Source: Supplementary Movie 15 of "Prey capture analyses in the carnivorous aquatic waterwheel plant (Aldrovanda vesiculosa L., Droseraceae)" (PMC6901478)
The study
The authors film single underwater snap-traps of Aldrovanda vesiculosa together with small live crustaceans, mainly the water flea Daphnia longicephala, using high-speed cameras on horizontal stereomicroscopes, and analyse the movements of trap and animal. In the main experiments, traps were cut off the plant and fixed in small water-filled cuvettes.

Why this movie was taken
It comes from initial test recordings with random animals from an outdoor pond in the Botanic Garden Freiburg, where no Aldrovanda is grown; the animal here is a copepod. Single greyscale view, no fluorescent marker. A trap has two lobes joined by a midrib; each lobe has a three-layered central region and a single-layered outer region, separated by the enclosure boundary, and an infolded rim with teeth. Trigger hairs lie inside, below that boundary. Recorded at 1,000 fps (1 ms per recorded frame), played at 20 fps; the file appears to contain repeated frames. No clock or scale bar; trap length is estimated at about 3 mm.

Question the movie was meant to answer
How do the copepod and the trap each move during their encounter, and on what time scale?

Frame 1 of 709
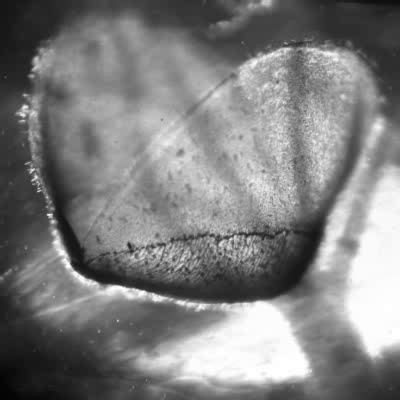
This is a single snap-trap of the waterwheel plant, a leaf turned into an underwater animal catcher: two thin, translucent lobes hinged along a midrib, with sensory trigger hairs in the three-layered central part and a single-layered outer part ending in an infolded, toothed rim. In other work on Aldrovanda, deflecting a trigger hair sets off an action potential and a fast loss of potassium and turgor (PMC4846995); water shifts in cells along the midrib and release of stored elastic energy then bend the midrib, and the lobes amplify that bend into closure (PMC9330566), in roughly 20 to 100 ms. Slower narrowing and sealing then form a digestive cavity. Millisecond recording can therefore separate the animal's movements from the plant's response.

The trap is open and at rest: the near lobe's free margin and the bristly rim of the far lobe stand wide apart, although the oblique view makes the gape hard to measure. Small dark spots in the lobes are probably glands. The jagged line low in the near lobe is probably the enclosure boundary, so the dense, textured strip between it and the convex edge, probably the midrib, would be part of the three-layered region. In the water just outside the gap lies a pale, beaded, curved object, probably the copepod and its antennule, out of focus. A single frame cannot show whether a trigger hair has been touched.

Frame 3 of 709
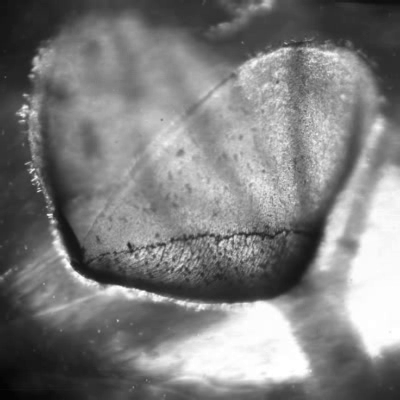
The trap stays open and at rest: the midrib keeps its curvature, the lobes keep the same gape, and the leaf tissue beside the trap has not shifted. At most about 2 ms of real time separates these views, and possibly less because the file may repeat frames. That is brief compared with the tens of milliseconds that closure takes in other work, so stillness fits an unstimulated trap but cannot exclude a trigger-hair deflection that has just happened. An action potential would not be visible here; only the motor cells' mechanical output, midrib bending and lobe approach, could show. The probable copepod, a pale, beaded, curved shape in the water just outside the gap, makes no swimming stroke. This pair therefore serves as a resting baseline for both animal and trap.

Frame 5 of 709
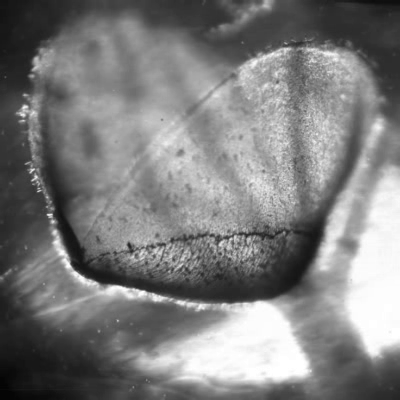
The trap is still holding its open posture: neither lobe has moved towards the other, and no outline has bent. At most 2 ms has passed since the last view, so the motor cells have produced no visible mechanical output. This extends the resting baseline but says nothing about whether a trigger hair has been deflected, because an action potential, or the first ion and water loss from motor cells, could be under way before any tissue bends. The probable copepod hangs almost motionless just outside the gap, and the small particles in the water stay essentially in place, so neither an escape jump nor a closing trap is driving strong flow.

The jagged line runs across the inside of the near lobe, close above the thick convex edge that is probably the midrib, while the bristly free rim lies far from it. This favours the enclosure boundary, the step where the three-layered lobe thins to a single layer.

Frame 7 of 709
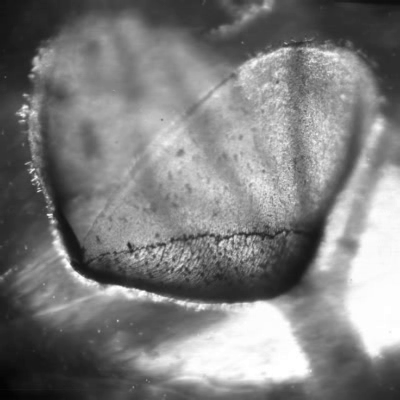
The trap is still open and mechanically quiet: the lobes keep their gape, the probable enclosure boundary keeps its shape, and the trap base has not shifted against the tissue that carries it. That out-of-focus tissue is probably the petiole, which joins the trap at its base and continues past it as stiff bristles. The joint is a useful reference, because a midrib that began to bend should move the lobes relative to this support, whereas a knock from an animal would more likely rock the trap and petiole together. Neither happens here.

At most another 2 ms has passed, bringing the resting baseline to about 6 ms or less. The motor cells have therefore produced no visible bending, although electrical signalling would remain hidden. The probable copepod stays at rest in the water outside the gap.

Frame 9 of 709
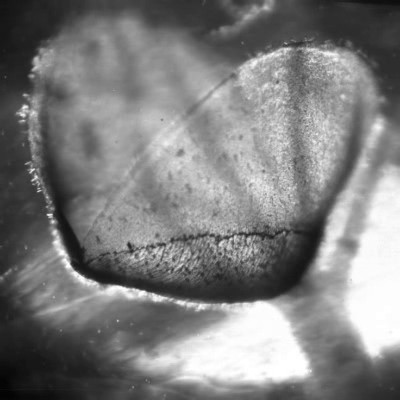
The trap remains open and mechanically quiet, with no sign that the motor cells have begun to bend the midrib. The probable enclosure boundary stays at the same distance from the convex midrib edge beneath it, the strip of elongated cells between them is neither stretched nor buckled, and the trap keeps its position on its probable petiole. The resting baseline now spans about 8 ms or less.

The fine oblique line from one end of the trap to the notch has also stayed put. The near lobe's cell texture ends there and the line runs on into the rounded upper edge of that lobe, so it is probably the near lobe's free margin; its distance from the far lobe's bristly rim then measures the gape. The copepod, if the pale beaded shape outside the gap is indeed the animal, has not moved, and suspended particles hold their places, so no stroke or lobe movement is visibly driving water. A silent electrical response remains possible.

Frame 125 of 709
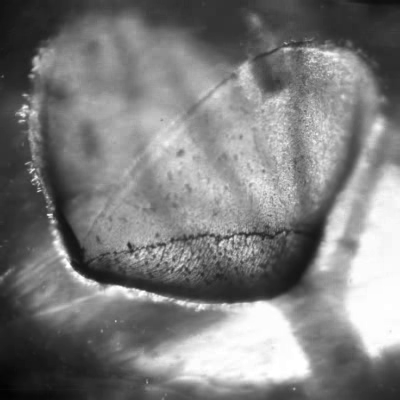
The copepod has reached the trap and is now slipping into it, while the trap stays open. It hangs in the water outside the gap, then swings round and jumps to the near lobe's margin within about 8 ms or less near frames 49–57. There it rests at the edge for roughly 60 ms, its body part hidden behind the lobe. Near frames 121–125 it makes a second stroke: the body advances by 0.2–0.3 mm in 5 ms or less as a dark shadow seen through the translucent lobe, with a narrower part still trailing outside. Swimming strokes probably drive both bursts, since no lobe motion or visible flow carries the animal. The trailing part could be the tail, making the entry head-first.

The lobes, enclosure boundary and trap base have not shifted over at most about 116 ms, long enough for closure to have become visible had the trap been triggered at the start. The copepod's visit to the margin has therefore not visibly triggered it. The animal is still near the margin, probably short of the deeper trigger hairs, though a recent touch remains possible.

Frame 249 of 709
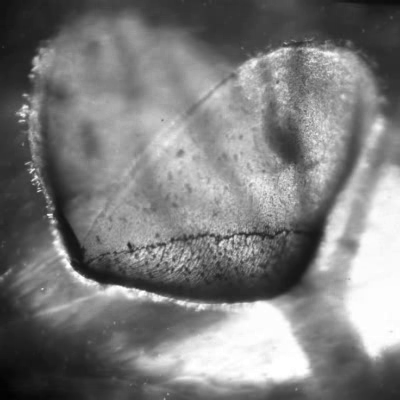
The copepod has gone deeper behind the near lobe, probably into the space between the lobes, yet the trap has not begun to close. It finishes entering by about frame 145, creeps only slightly for roughly 80 ms, then makes one fast advance of about 0.3 mm near frames 229–243 and slows again. Its leading end now lies roughly 1 mm inside the margin, and no part of it remains visible outside. Its broad front end points inward and its narrow rear toward the entrance, which supports the earlier guess of head-first entry. Fine projections beside the front, probably antennules, disappear during the advance and show again afterwards, as expected if the animal folds them back during a swimming stroke.

Fast advances separated by near stillness fit the hop-and-rest swimming of many copepods.

The lobe outlines, enclosure boundary and base keep their places, so the motor cells have produced no visible bending. Either the animal has not deflected a trigger hair enough, or a touch is too recent to show; the hairs themselves cannot be resolved here. Entry alone, then, has not visibly triggered the trap.

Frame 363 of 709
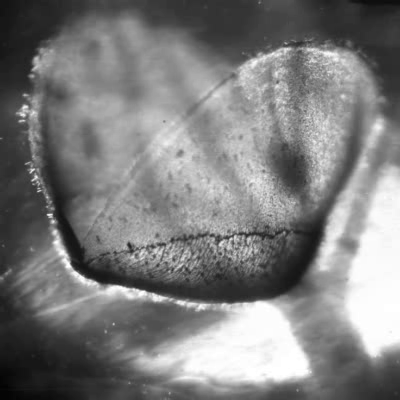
The copepod has hopped deeper behind the near lobe, and the trap still has not responded. After resting for about 55 ms it advances by roughly another 0.3 mm toward the midrib in one move of 12–14 ms or less, near frames 301–313, then stays almost still for the next 50 ms. This repeats the hop-and-pause pattern and favours a swimming stroke over a slow glide. The antennules no longer show beside the front, and the body looks shorter and more blurred. The animal has probably tilted or moved away from the near lobe wall, perhaps with its antennules swept back.

The lobe outlines, enclosure boundary and base are unchanged. Up to about 300 ms has passed since the copepod reached the margin and about 240 ms since it slipped past it, so a trigger at the start of entry would probably have produced visible bending by now. Trigger hairs lie below the enclosure boundary, so contact should become likelier as the animal nears it, but none is visible; a weak touch or a recent, still-silent signal remains possible.

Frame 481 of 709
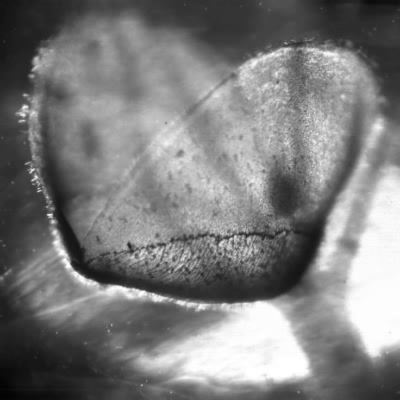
The copepod has hopped further into the trap and turned, and the trap is still open. After about 90 ms of rest its dark body advances roughly another 0.2 mm toward the enclosure boundary in 6–8 ms or less, near frames 405–411. It then pivots over the next 15–20 ms and settles, with only a small stir near frames 453–465. The slanted body has become a compact oval, and the narrow shadow behind it has faded. The animal has probably pitched so that we see it nearer end-on, its tail hidden behind the body. The abrupt start points to a swimming stroke rather than drift.

Lobes, enclosure boundary and base remain unchanged up to about 420 ms after the copepod reached the margin, so its passage so far has apparently not triggered the motor cells. The animal now lies close to the enclosure boundary in projection, but its depth between the lobes is unknown, so nearness to the trigger hairs cannot be judged. A very recent touch could still be mechanically silent.

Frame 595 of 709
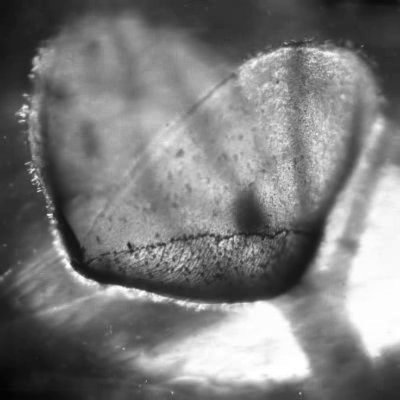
The copepod has turned inside the trap and followed the enclosure boundary, and the trap remains open. Instead of continuing toward the probable petiole, it swings round near frames 517–529, lying for a moment as an elongated body along the boundary, pauses for about 40 ms, and makes a second short hop near frames 569–575 that brings it up to the boundary in projection. Together these moves carry it about 0.3 mm along the boundary, away from the petiole. It is then almost still. The compact oval has become a teardrop with its broad end at the boundary and a narrow tip pointing back toward the entrance. The animal has therefore probably pitched back toward side view, showing its tapering rear. Swimming strokes probably made both moves, though contact with a lobe wall could have helped turn it.

The lobes, enclosure boundary and base keep their places up to about 540 ms after it reached the margin, so moving and turning inside have still produced no visible motor response. The copepod may have missed the trigger hairs or deflected them too weakly; a very recent touch could remain silent.

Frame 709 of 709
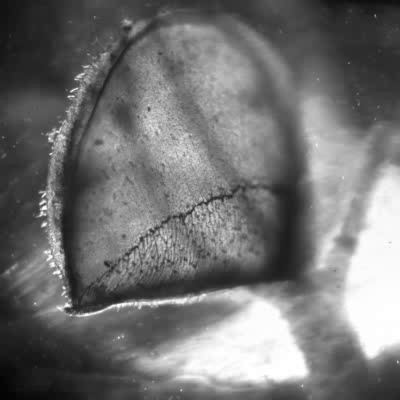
The trap snaps shut, but the copepod escapes before the gap closes. Near frames 621–633 the animal swings round at the enclosure boundary into a rounded, nearly end-on shape; the trap first moves near frame 653, about 30 ms or less later. That turn could have bent a trigger hair, but no touch is visible. The copepod stays put until about frame 657, some 4 ms after the trap starts, then bolts head-first with its narrow tail trailing toward the petiole. It covers about 2 mm in 12 ms or less, crosses in front of the far lobe and over its bristly rim near frames 669–671, and is out of view by frame 677. That is roughly 0.15–0.2 m/s on average and faster at its peak. Other copepods bolt when moving water bends setae on their antennules (PMC3384626), so flow or wall movement from the closing lobes probably set off this jump.

The projected gap was still a little over half its resting width as the animal crossed the rim. The near lobe's free margin then sweeps on to lie close to the far rim, and the gap is almost closed by about frame 697, about 45 ms or less after onset. The convex lower edge straightens and tilts by about 20° while the petiole stays still, as expected if midrib bending drives the lobes together. The trap has closed without this prey. Slower narrowing and sealing are not seen here.

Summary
The waterwheel trap turns a touch inside its lobes into movement. In other work, a bent trigger hair fires an action potential with fast turgor loss (PMC4846995), and water shifts along the midrib with stored elastic energy bend it and drive the lobes together (PMC9330566). Here the open trap stayed still while a copepod jumped to its margin near frame 57, slipped in head-first near frame 121, and moved inward in hops near frames 229–243, 301–313, 405–411, 517–529 and 569–575, with near rest between them. It ended close to the enclosure boundary, the jagged line beside the midrib, and swung round there near frames 621–633.

The trap first moved near frame 653, about 595 ms or less after the copepod reached the margin. About 4 ms later the copepod bolted. It crossed the far lobe's rim near frames 669–671, while the projected gap was still a little over half its resting width, and was out of view by frame 677. The gap was almost closed by about frame 697. The midrib straightened and tilted by about 20° while the petiole stayed still. The trap closed and the prey escaped.

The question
The movie answers this well for timing. Inside the open trap the copepod moves in hops of about 6–14 ms or less, with pauses of about 40–105 ms, and it turns. Its escape is much faster: about 2 mm in 12 ms or less, roughly 0.15–0.2 m/s on average and higher at the peak; the distance rests on the estimated trap length. A small cyclopoid copepod reaches mean escape speeds of about 40–130 mm/s (PMC10784515). The trap does nothing visible for up to about 650 ms, then closes once in about 45 ms or less, within the 20–50 ms reported for Aldrovanda (PMC7671111). If frames are repeated, times are upper limits and speeds lower limits. The copepod needed about 14–18 ms to get out and the trap about 45 ms to shut, so the animal won. The trigger touch and the animal's depth between the lobes are not visible.

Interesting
1. The copepod bolts only after the lobes have begun to move, within about 4–6 ms. Flow or wall movement probably alarmed it, as flow signals do in other copepods (PMC3384626), though a response to its own collision is possible. The order is clear, its cause uncertain. Closing a model trap at different speeds around copepods, with flow tracking, would test this.

2. The copepod tours the trap for more than half a second before closure, and its last turn, near frames 621–633, precedes the first trap motion by about 20–32 ms or less. That turn may have bent a trigger hair, after earlier hops missed the hairs or touched them too weakly; confidence is low. Filming with trigger hairs in focus while recording trap voltage would test it.

3. The copepod does not leave by the way it came: it turns and exits over the far lobe's rim, head-first. Whether it heads for the widest remaining opening or simply goes where it was pointing is a guess. Tracking many escapes in three dimensions against the shrinking gap would separate these.

